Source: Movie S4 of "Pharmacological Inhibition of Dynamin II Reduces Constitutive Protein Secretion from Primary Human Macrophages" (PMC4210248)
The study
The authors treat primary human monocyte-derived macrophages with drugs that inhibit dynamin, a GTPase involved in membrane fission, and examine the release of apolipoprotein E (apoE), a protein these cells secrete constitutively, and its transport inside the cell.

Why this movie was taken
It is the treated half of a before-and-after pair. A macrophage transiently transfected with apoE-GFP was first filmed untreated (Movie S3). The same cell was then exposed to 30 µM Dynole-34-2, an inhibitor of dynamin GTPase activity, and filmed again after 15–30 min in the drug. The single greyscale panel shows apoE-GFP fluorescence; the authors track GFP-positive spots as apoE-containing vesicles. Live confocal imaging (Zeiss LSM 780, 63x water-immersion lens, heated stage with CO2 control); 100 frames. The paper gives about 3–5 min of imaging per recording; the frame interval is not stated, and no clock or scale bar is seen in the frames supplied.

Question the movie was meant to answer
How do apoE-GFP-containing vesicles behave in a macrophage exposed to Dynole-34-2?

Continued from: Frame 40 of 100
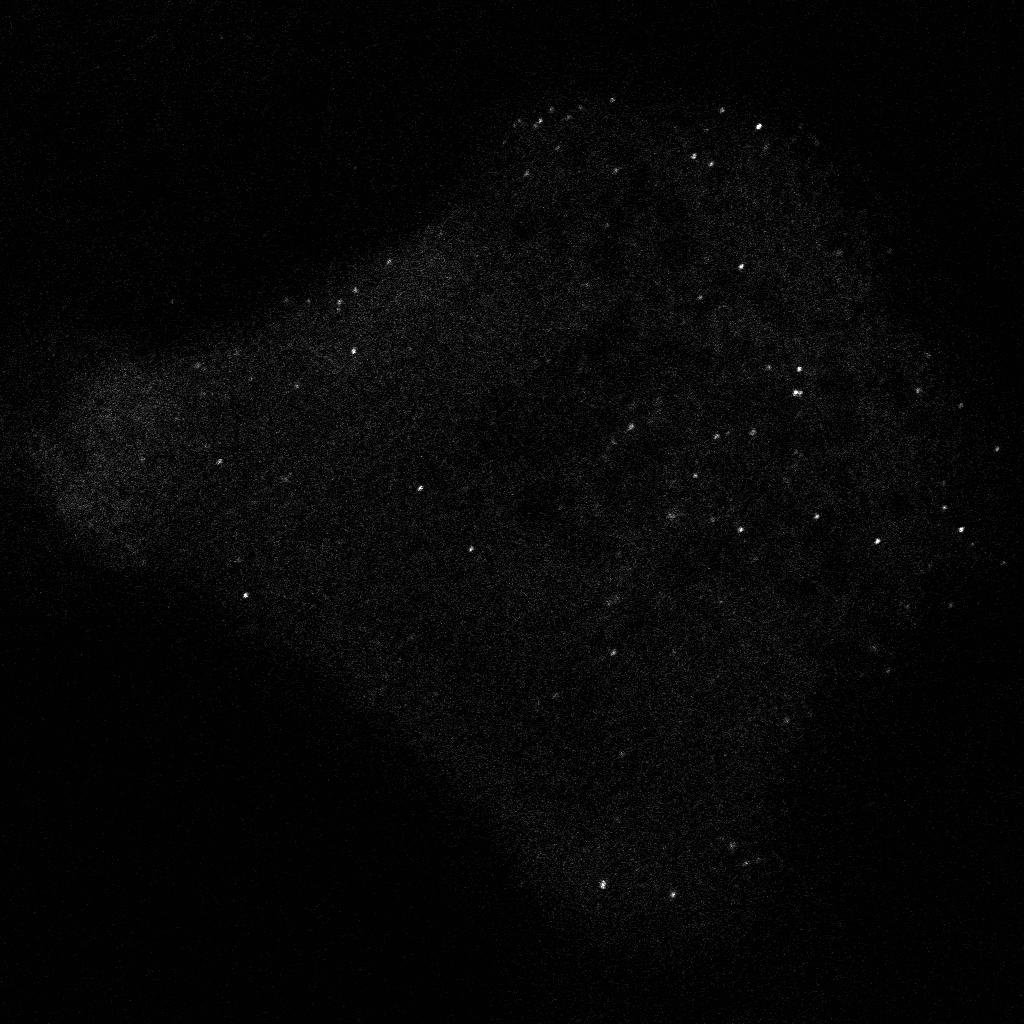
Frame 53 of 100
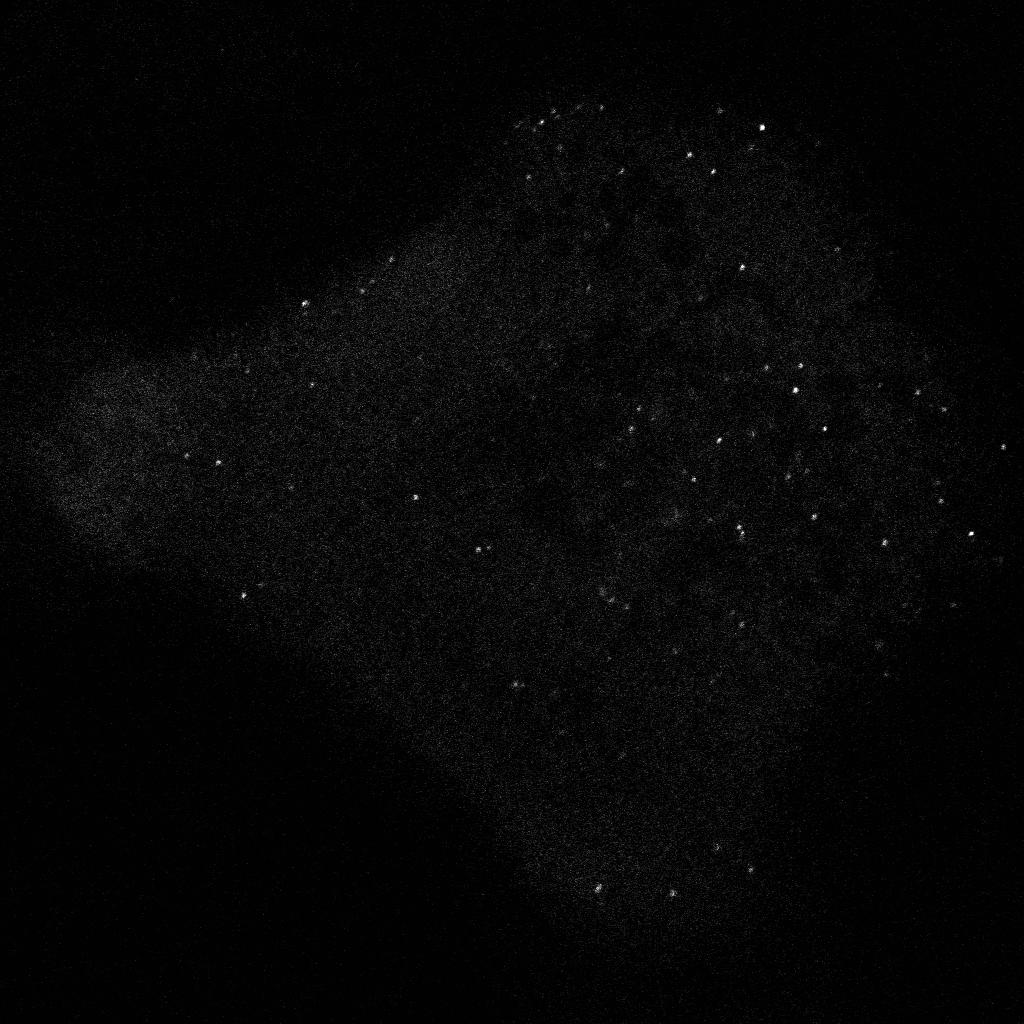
ApoE carriers in the drugged macrophage still reverse over long distances. The bright vesicle in the upper neck, probably the one that ran inward earlier, edges back toward the nearby margin, takes a longer step to it, then appears to run along it toward the tapered end. Its identity is inferred, but this rest, run and turn fits switching between motors or tracks better than diffusion.

In the right-hand body, a vesicle that overlaps a bright parked one draws away over three frames and then stays put, while the parked one does not move. Two vesicles passing each other explains this without fission.

Just inside the neck, a spot where the earlier runner had faded brightens, then is lost again. That supports the reading that it left the optical section rather than secreting its cargo. A lower-body vesicle likewise vanishes and reappears not far away.

Between neck and cell centre, one vesicle gains a dim companion, and the two wander and shift around each other but stay close. They could be tethered vesicles, or buds still joined because fission is blocked; the resolution cannot tell. The nearby bright vesicle barely moves, and the merged spot at the lower end has not separated.

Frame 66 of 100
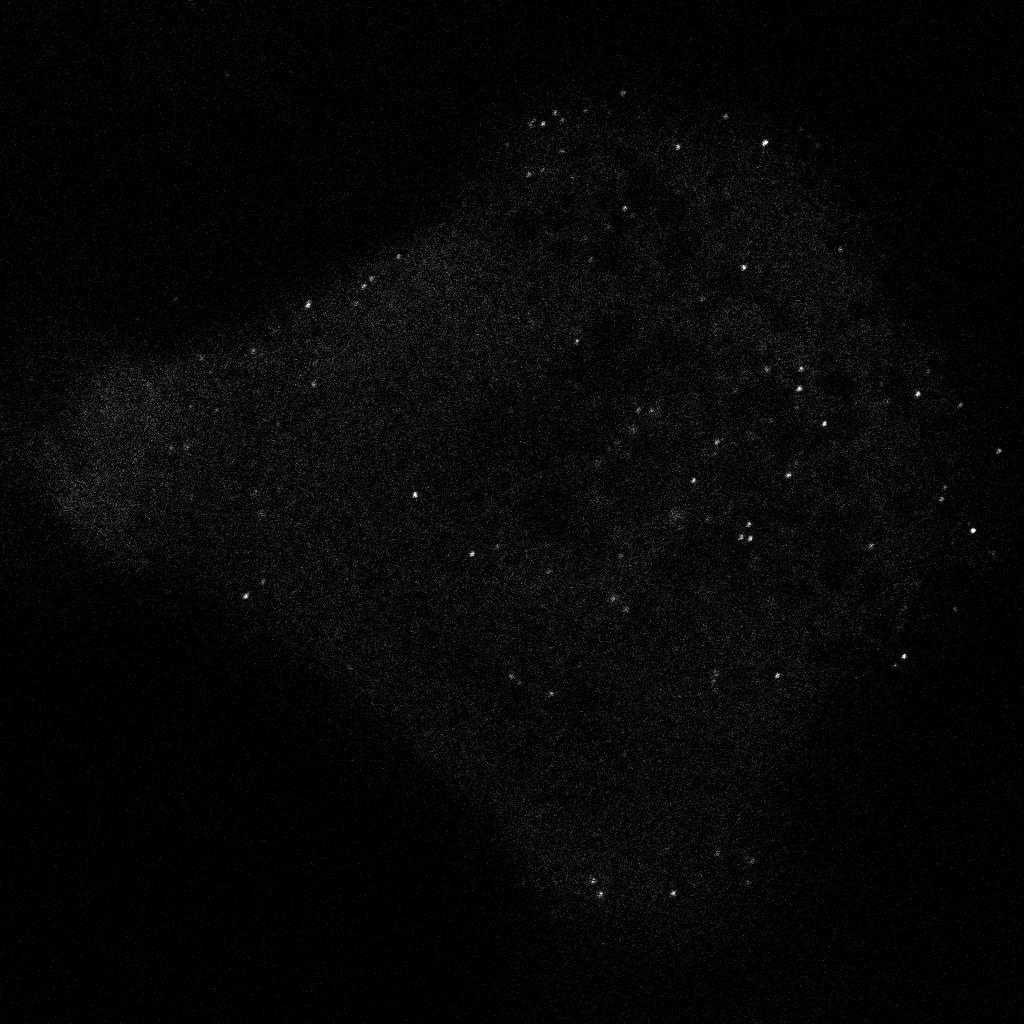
ApoE carriers in the drugged macrophage still travel in both directions with stop-start timing. Below the upper margin, one vesicle waits, steps deeper into the cell and then holds its new position, while a neighbour creeps toward the rim. A bright rim vesicle sits nearly still, then jumps inward in the last frame. Farther inside, a faint vesicle rests and then shifts away from the tapered end. These unsynchronised moves suggest intermittent motor engagement. The bright vesicle at the upper neck margin, by contrast, stays parked without visible release.

Close associations loosen. The elongated spot at the lower end resolves into two, so overlap or docking now looks likelier than full fusion. The pair between neck and cell centre drifts well apart, weakening the idea of a stable membrane neck. A tight pair in the right-hand body becomes three spots; separation or arrival into focus could explain this, so dynamin-dependent fission cannot be inferred.

Just inside the neck, a vesicle fades without a visible flash, leaving secretion unproven.

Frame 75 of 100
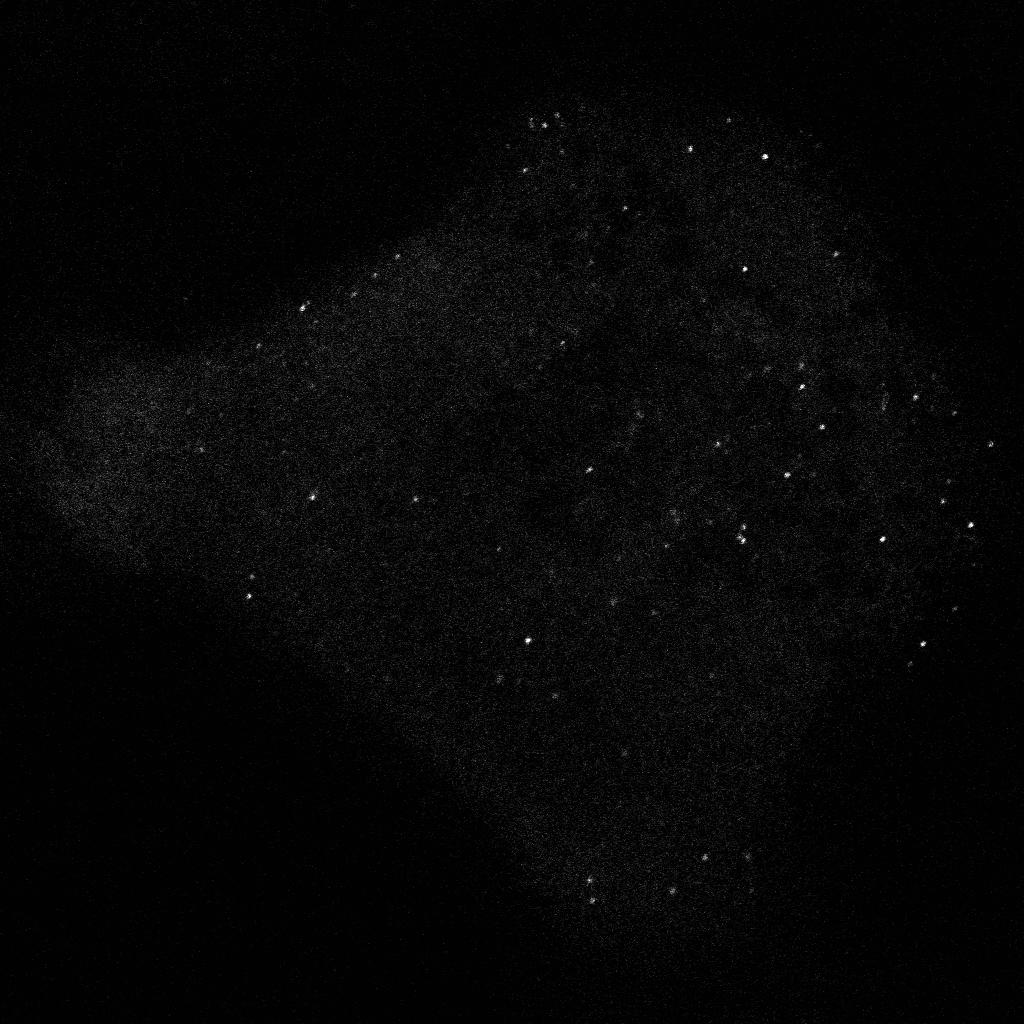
A parked apoE carrier in the drugged macrophage shifts suddenly after a long wait. Between neck and centre, the brighter member of the pair that separated earlier barely moves until frame 74, then jumps back past its dim companion at unchanged brightness. One frame later it is gone from there and the companion remains. A motor may have engaged, though where it went is not seen. A bright spot also appears toward the lower margin, but in the same frame as that jump, so it is probably another carrier. It may be the lower-body vesicle that had faded nearby a few frames earlier, which would mean a return into the optical section rather than a run. Another bright spot appears just inside the neck with no visible approach; it could be a runner or a change in depth.

At the upper rim, a bright vesicle rests, steps inward, then returns partway, suggesting opposing motors or a tether pulling it back. A right-margin vesicle instead creeps steadily along the edge and outward. The trio in the right-hand body tightens again, further weakening any inference of fission. The lower-body vesicle fades without a flash, so its loss is not evidence of secretion.

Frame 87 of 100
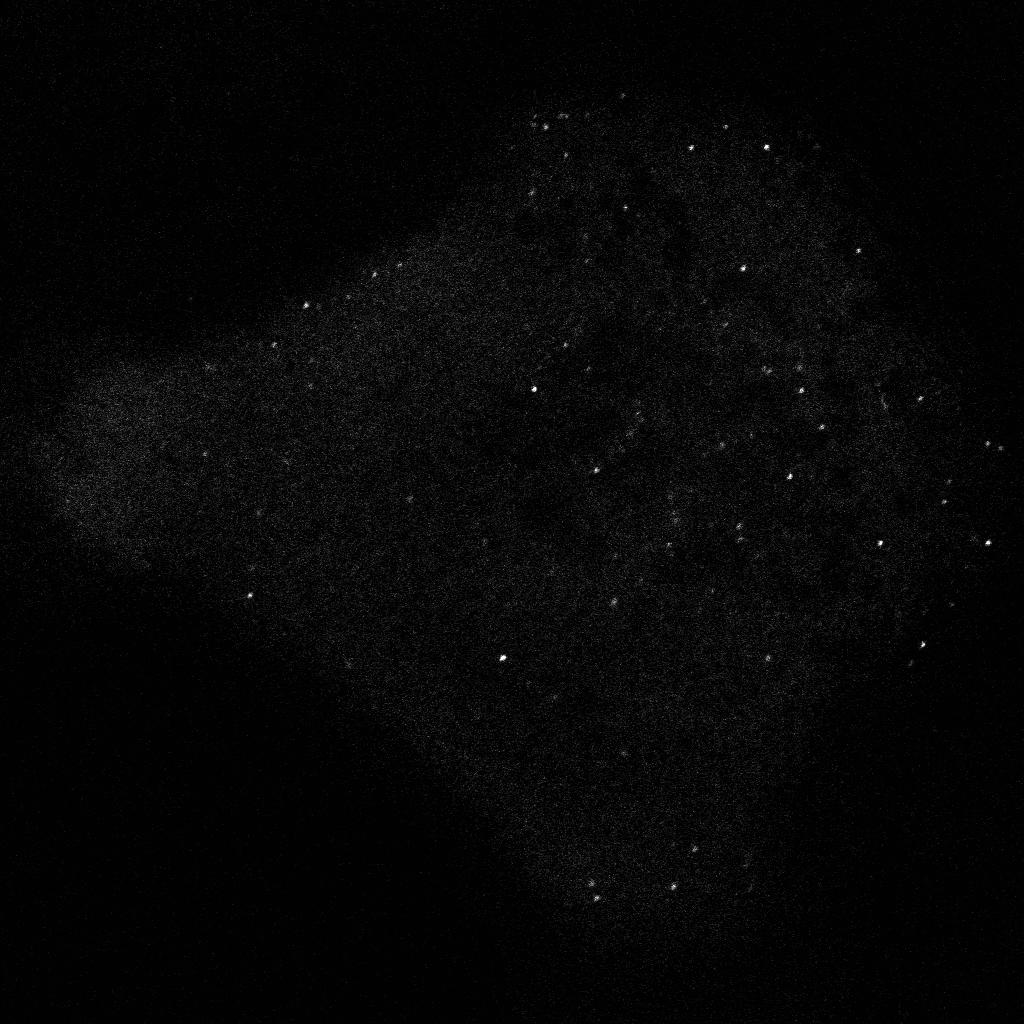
ApoE carriers in the drugged macrophage still combine brief runs with long parking. The bright vesicle that had appeared toward the lower margin stays nearly put at first, then creeps on toward that margin and the tapered end. It dims and recovers repeatedly, which suggests depth changes and again shows that fading need not mean secretion. Farther up, another appears dimly between the neck and the cell centre, shifts and brightens in the next frame, holds, makes one clear step deeper into the cell and stops again. It may have run in or entered the optical section.

The bright spot just inside the neck is gone by the next frame, and an equally bright one soon holds a site deeper in the body for four frames, takes one long step away from the tapered end, and vanishes too. This could be one fast carrier, but identity is uncertain.

At the periphery, the right-margin vesicle moves outward, then parks at the edge; an upper-right vesicle steps outward and pauses. The upper-rim vesicle drifts back outward only part of the way, regaining a little over half of its earlier inward excursion before it holds. Neither it nor the carrier parked at the right edge visibly releases apoE-GFP, so arrival and secretion remain separate steps.

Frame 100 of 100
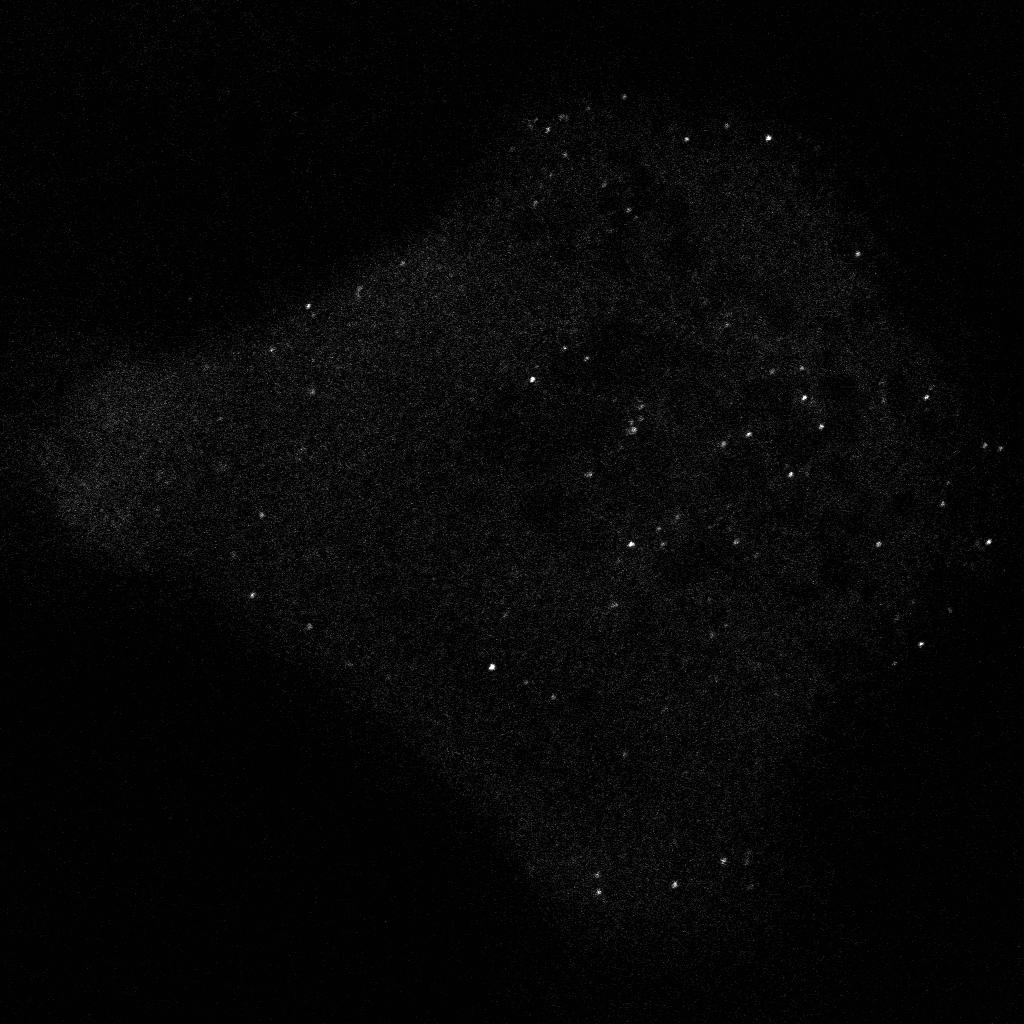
Carrier transport persists to the end of this dynamin-inhibited recording, still as brief steps between long waits. In the lower central body, an apoE-GFP vesicle brightens as it probably steps away from the tapered end, pauses, then moves deeper toward the cell interior and wavers there. Motor hauling followed by tethering or opposing pulls would explain this. The vesicle near the lower margin instead waits, edges back inward, then makes a longer outward step. Carriers parked at the right edge and lower neck margin hardly move.

A cell-centre vesicle, not the one lost early in the recording, dims and partly recovers almost in place, again fitting a depth change. In the upper body, a bright vesicle that had hardly moved since the start disappears from one frame to the next, and a long-parked, flickering one between neck and centre is lost over two frames. Neither shows a spreading flash, so secretion remains unproven.

Dozens of labelled vesicles remain, so 30 µM Dynole-34-2 neither freezes all traffic nor clears the carriers here. Whether it slows movement needs the untreated recording of this cell; apoE release needs a separate measurement.

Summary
ApoE-GFP is made in the ER, and its carriers are probably hauled by opposing microtubule motors, with secretion requiring later membrane fusion. In hepatoma cells, apoE-associated viral cargo moves stop-and-start with reversals and depends on microtubules (PMC3252379). After 15–30 min in Dynole-34-2, this macrophage still holds dozens of labelled vesicles. Frame times are rough, taken from 3–5 min per 100 frames. By about 13–21 s (frame 8), most vesicles jiggle near one place while a few travel. Around 20–35 s, one reverses (frame 11), and fading around the neck recovers by the next frame, which suggests an imaging disturbance rather than release. Over about 0.5–1.6 min (frames 17–31), individual vesicles run, turn and move oppositely to neighbours, and the vesicle at the cell centre is lost from view. Soon after (frames 35–40), a vesicle long parked at the neck margin probably makes the most striking run. By about 2–3.3 min (frame 66), several close associations have loosened, so fission or fusion cannot be inferred from them. At 3–5 min (frame 100), runs and long pauses continue, and vesicles remain along the margins and through the body. No spreading flash of release was seen, but brief fusions could fall between frames.

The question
In this macrophage under Dynole-34-2, apoE-GFP vesicles stay numerous and some remain mobile: most dwell or jiggle, while a minority make intermittent, bidirectional runs. Frames 12–21 show divergent movement, frames 21–31 sustained runs and turns, frames 35–40 a probable run along the neck margin after long parking, and frames 87–100 persistence to the end. Frames 1 and 100 show that the cell is not emptied of labelled vesicles.

Transport is therefore not abolished, but it looks reduced. In the untreated recording of this same cell (Movie S3), vesicles of comparable brightness shift further: over five frames, about 14% of tracked displacements exceed roughly 2% of the cell's length, against about 3% in the drug. The difference keeps its direction when crowded vesicles are left out, but its size depends on how tracks are linked and where in the cell vesicles are counted. It assumes the same frame interval and a similar focal plane, and neither is stated. This is one cell, filmed before and then after drug, so elapsed time or light exposure could contribute. Dynole also has signalling effects thought to be off-target in endothelial cells (PMC8145957), so slowing need not come from dynamin. The movie cannot show whether secretion is blocked, or how other cells respond.

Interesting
1. Some vesicles park for much of the recording, such as those in the right-hand body, while others travel. This could mean tethering or a separate endocytic population. I am confident of the dwelling, unsure of the cause. Microtubule and actin labels, with Rab or lysosome markers and cytoskeletal drugs, would test it.

2. Several rim vesicles turn inward, one of them probably after a long stay at the neck margin, and others park at the edge without visible release. Arrival may therefore be reversible, or some may be recaptured apoE. I am fairly confident of the inward movement, but not of the cargo's route. Faster TIRF imaging with a pH-sensitive apoE tag and an added endocytic tracer would separate docking, fusion and uptake.

3. The tapered end keeps its haze but has almost no bright vesicles here, whereas before drug the same tapered end and the lower tip held many. Carriers may fail to reach or stay at these ends when transport slows, or a different focal plane may hide them. I am confident of the contrast between the two recordings, unsure of its cause. Z-stacks before and after drug, with vehicle-treated cells filmed at the same times, would test it.

